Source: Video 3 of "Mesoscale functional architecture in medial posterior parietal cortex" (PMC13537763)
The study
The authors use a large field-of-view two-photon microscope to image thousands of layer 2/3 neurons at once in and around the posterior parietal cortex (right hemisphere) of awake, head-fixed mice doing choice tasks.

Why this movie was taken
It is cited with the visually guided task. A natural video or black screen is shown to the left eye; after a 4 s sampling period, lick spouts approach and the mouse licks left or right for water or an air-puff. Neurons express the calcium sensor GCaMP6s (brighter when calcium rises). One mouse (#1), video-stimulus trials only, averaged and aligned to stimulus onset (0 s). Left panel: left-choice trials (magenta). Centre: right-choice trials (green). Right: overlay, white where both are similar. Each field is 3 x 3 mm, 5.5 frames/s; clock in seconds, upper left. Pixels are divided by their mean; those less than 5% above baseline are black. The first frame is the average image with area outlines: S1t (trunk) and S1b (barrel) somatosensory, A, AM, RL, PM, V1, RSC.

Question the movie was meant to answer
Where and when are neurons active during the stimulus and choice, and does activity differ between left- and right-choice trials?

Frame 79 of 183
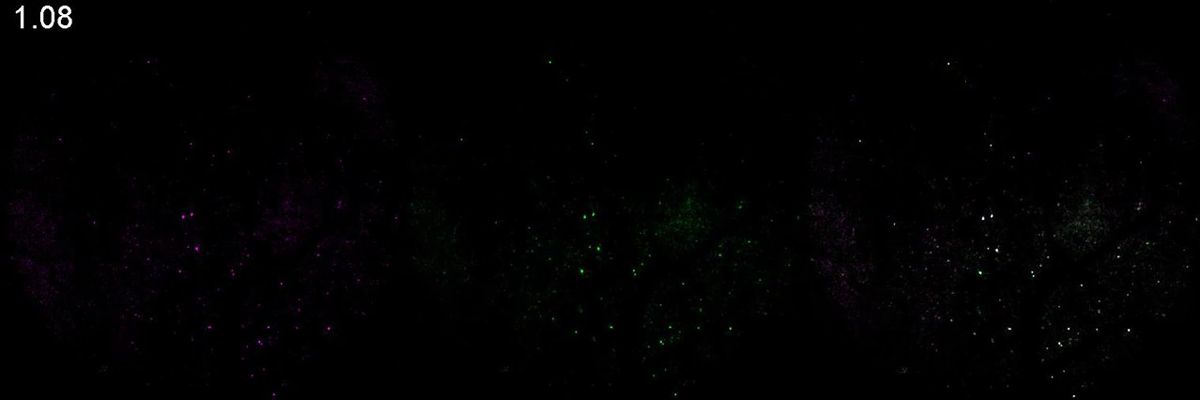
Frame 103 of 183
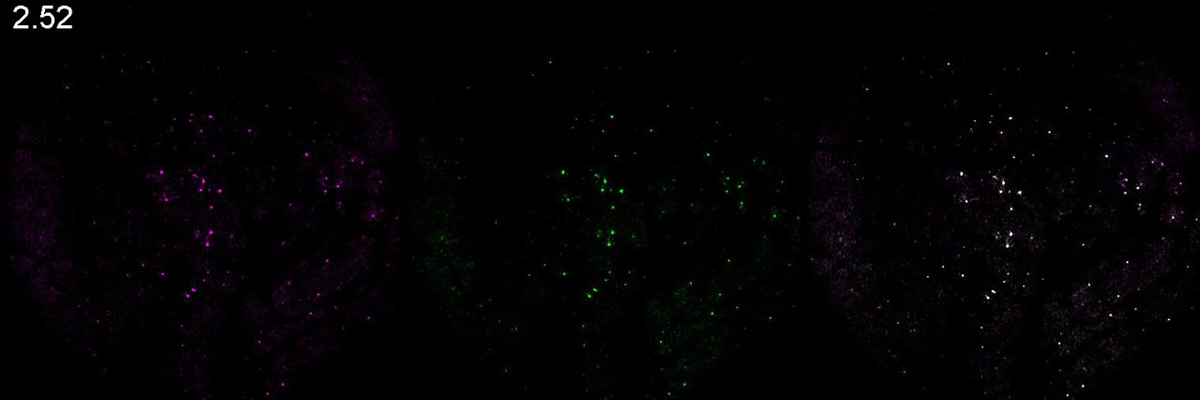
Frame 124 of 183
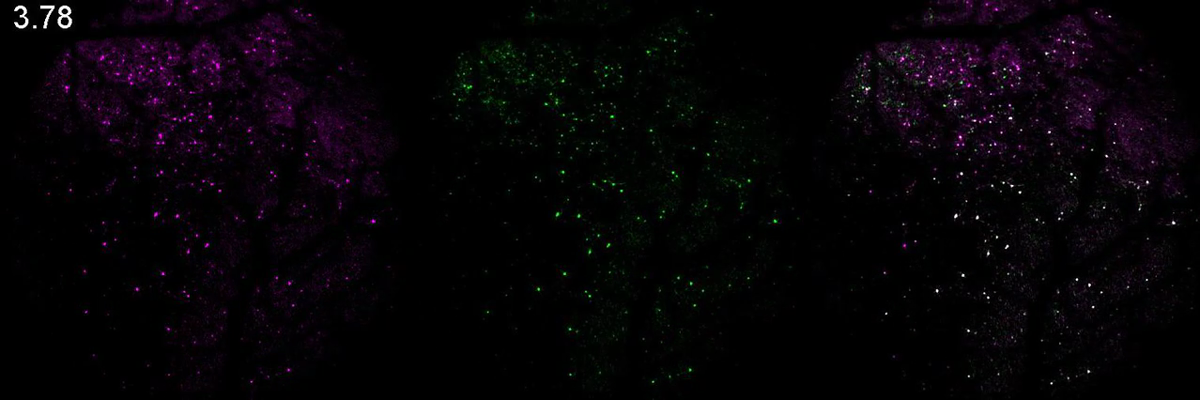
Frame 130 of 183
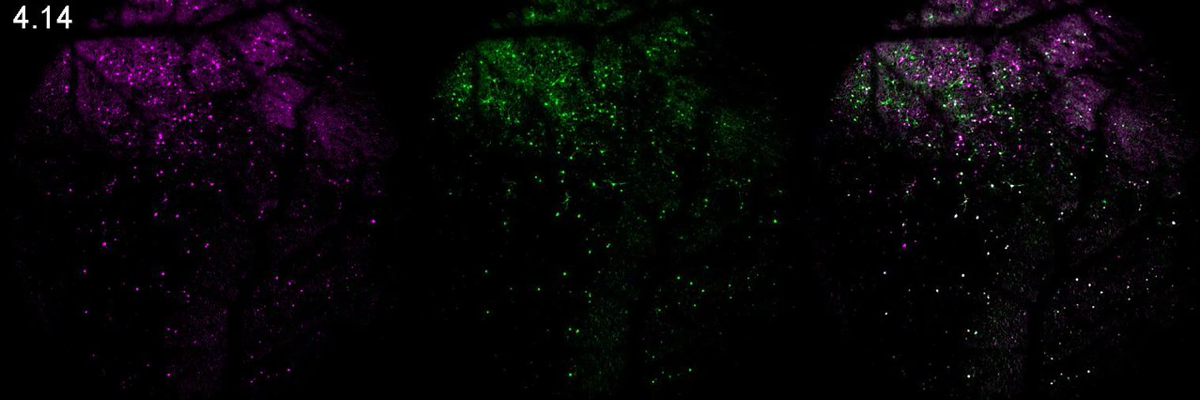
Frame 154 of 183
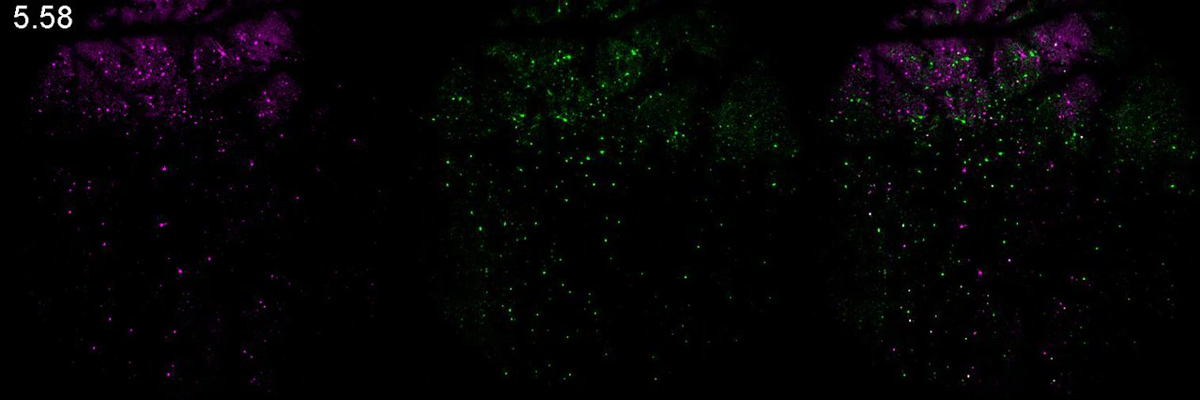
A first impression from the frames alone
A neuron at the RSC border signals left choice while the surrounding video response is still shared. Seen: by 3.06-3.42 s one cell at this border is active almost only in the left average, while most active AM, PM and V1 cells match between choices. It becomes one of the strongest choice-selective cells outside somatosensory cortex by 3.78-4.32 s, and the right average begins to catch up around 4.7 s. Inference: the preference appears before the nominal 4 s spout approach, and outside S1t and S1b where limb or whisker input is the easy explanation. It could carry a forming choice, a heading or posture signal, or trial history. One cell picked from thousands could also be a chance result of a few trials.

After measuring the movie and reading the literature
Retrosplenial neuron prefers left choices alongside somatosensory cells
One neuron near the edge of mouse retrosplenial cortex is much brighter on left-choice than right-choice trials, but it switches on at about the same time as left-preferring cells in body-touch cortex, so the movie does not show an early decision signal.

What cannot be tested comes first. The movies hold averages without trial labels, trial counts or body tracking, so whether this neuron predicts choice, or merely accompanies movement, is open.

The first reader saw one retrosplenial neuron preferring left choice from about 3 s. There are two cells. The spot lit at 3.06-3.42 s sits 11 pixels lateral to the later one. It is active in both averages with a moderate left bias (46 vs 18 at 3.42 s). The strong cell is dark at 3.24 s and just starting at 3.42 s. Its left average reaches 58 by 3.60 s and 121 by 4.32 s, when its right average is 15. It has the largest left-minus-right difference of 347 cells outside S1t, S1b and A. That difference of 86 exceeds the leftward maximum of 24 in the video period, although rightward differences down to -71 occur there. Its right response later reaches about a third of the left, so delay alone is not enough.

Does it lead somatosensory cortex? The data cannot say. At 10% of peak the S1t mean is ahead by 0.4 s; at 25% by 0.1 s; at 50 and 75% the cell is ahead by 0.04 and 0.10 s. Earlier-starting S1t/A cells number 96, 58, 27 and 25 of 125. Both rise before the nominal 4 s, so an early start does not separate decision from preparation or movement.

Video 1 shows the same field without averaging. I labelled S1t/A cells as left- or right-preferring from Video 3 and asked which group the cell follows. It follows the 16 left cells (r = 0.77, best lag zero), not the 46 right ones (0.08), and is active in 3 of 3 left-type but also 1 of 11 right-type events. Against this: without the two largest events r is 0.39, per-event lags go both ways, the left group is heterogeneous, and Video 1 may belong to the averaged session.

The paper reports very low choice decoding one second before choice, and few selective RSC neurons. It also reports tail and paw movement tied to choice and its timing. Right choices in video trials are errors with air-puff and video offset, so the late difference mixes choice with outcome. No figure could be opened.

Conclusion: one RSC cell in one mouse co-activates with left-preferring S1t/A cells; action or posture is the simplest, inferred cause (about 65%). Choice signals in RSC neurons are known from navigation (PMC10102117); only a single non-navigation example remains.

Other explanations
(a) Forming decision or history signal in RSC: ~15%. For: cell 1 rises by 3.6 s, before the nominal 4 s, and at 50-75% thresholds is slightly ahead of the S1t mean. Cell 2 has an earlier weak bias. Against: S1t/S1b also rise before 4 s; zero mean lag in Video 1; the paper reports very low choice decoding 1 s before choice in all areas. That decoding uses 50-cell groups and a single time, so it does not exclude one cell 0.4 s before.

(b) Chance or few-trial average: ~12%. For: picked from 1,184 detected peaks; video + right-choice trials are errors, number unknown; differences down to -71 occur in the video phase. Against: 86 vs leftward maximum 24, and left-ensemble following in Video 1, which may not be independent.

(c) Outcome or stimulus difference (left = water; right = error, air-puff, video off): ~5% as sole cause; probably adds to the late difference. Does not easily explain 3.6 s unless the clock is offset.

(d) Imaging artefact: ~3%. Neighbour stable, annulus rises only from 2.4 to 6.1 in the left average, compact soma varies in Video 1. Codec bleed makes false green in the overlay.

(e) Reaction-time shift alone: disfavoured, right peak about a third of left. Shares above are for the main cause and sum to 100% with the best explanation.

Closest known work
PMC13537763 (source, opened): same data; choice cells mainly in S1t/A, few selective in RSC. Left over: one located RSC cell and its co-activity with left-preferring S1t/A cells.

PMC10102117 (opened, passages), nearest other paper: neurons that predict choice before correct choices in virtual navigation, densest in RSC; it cites choice sequences in RSC. Same: single RSC neurons with choice signals. Differs: running navigation, trial statistics. Left over as new: only a directional-lick example without navigation, n = 1 cell.

PMC13313688 (opened, passages): RSC first dorsal area to discriminate context before whisker-guided licking. Differs: context, widefield.

Seen as abstracts only: PMC9259027, PMC5663966. Nine searches were run; none returned a left/right-lick RSC cell co-active with trunk S1, which does not exclude one.

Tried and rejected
- Overlay colours as a measure: chroma bleed gives false green (peak 82 in overlay; right-panel mean 0 at 3.60 s).
- Whole-panel phase correlation for alignment: gave a -32 px codec artefact; replaced by bounded correlation.
- The 3.06 s spot as the later cell: rejected by peak positions.
- My earlier statement that the cell does not precede S1t: withdrawn, because the order reverses between the 10-25% and 50-75% thresholds.
- Pure lag: not a full account.
- Not possible: label shuffles, held-out prediction, movement regression, trial counts, figure viewing.

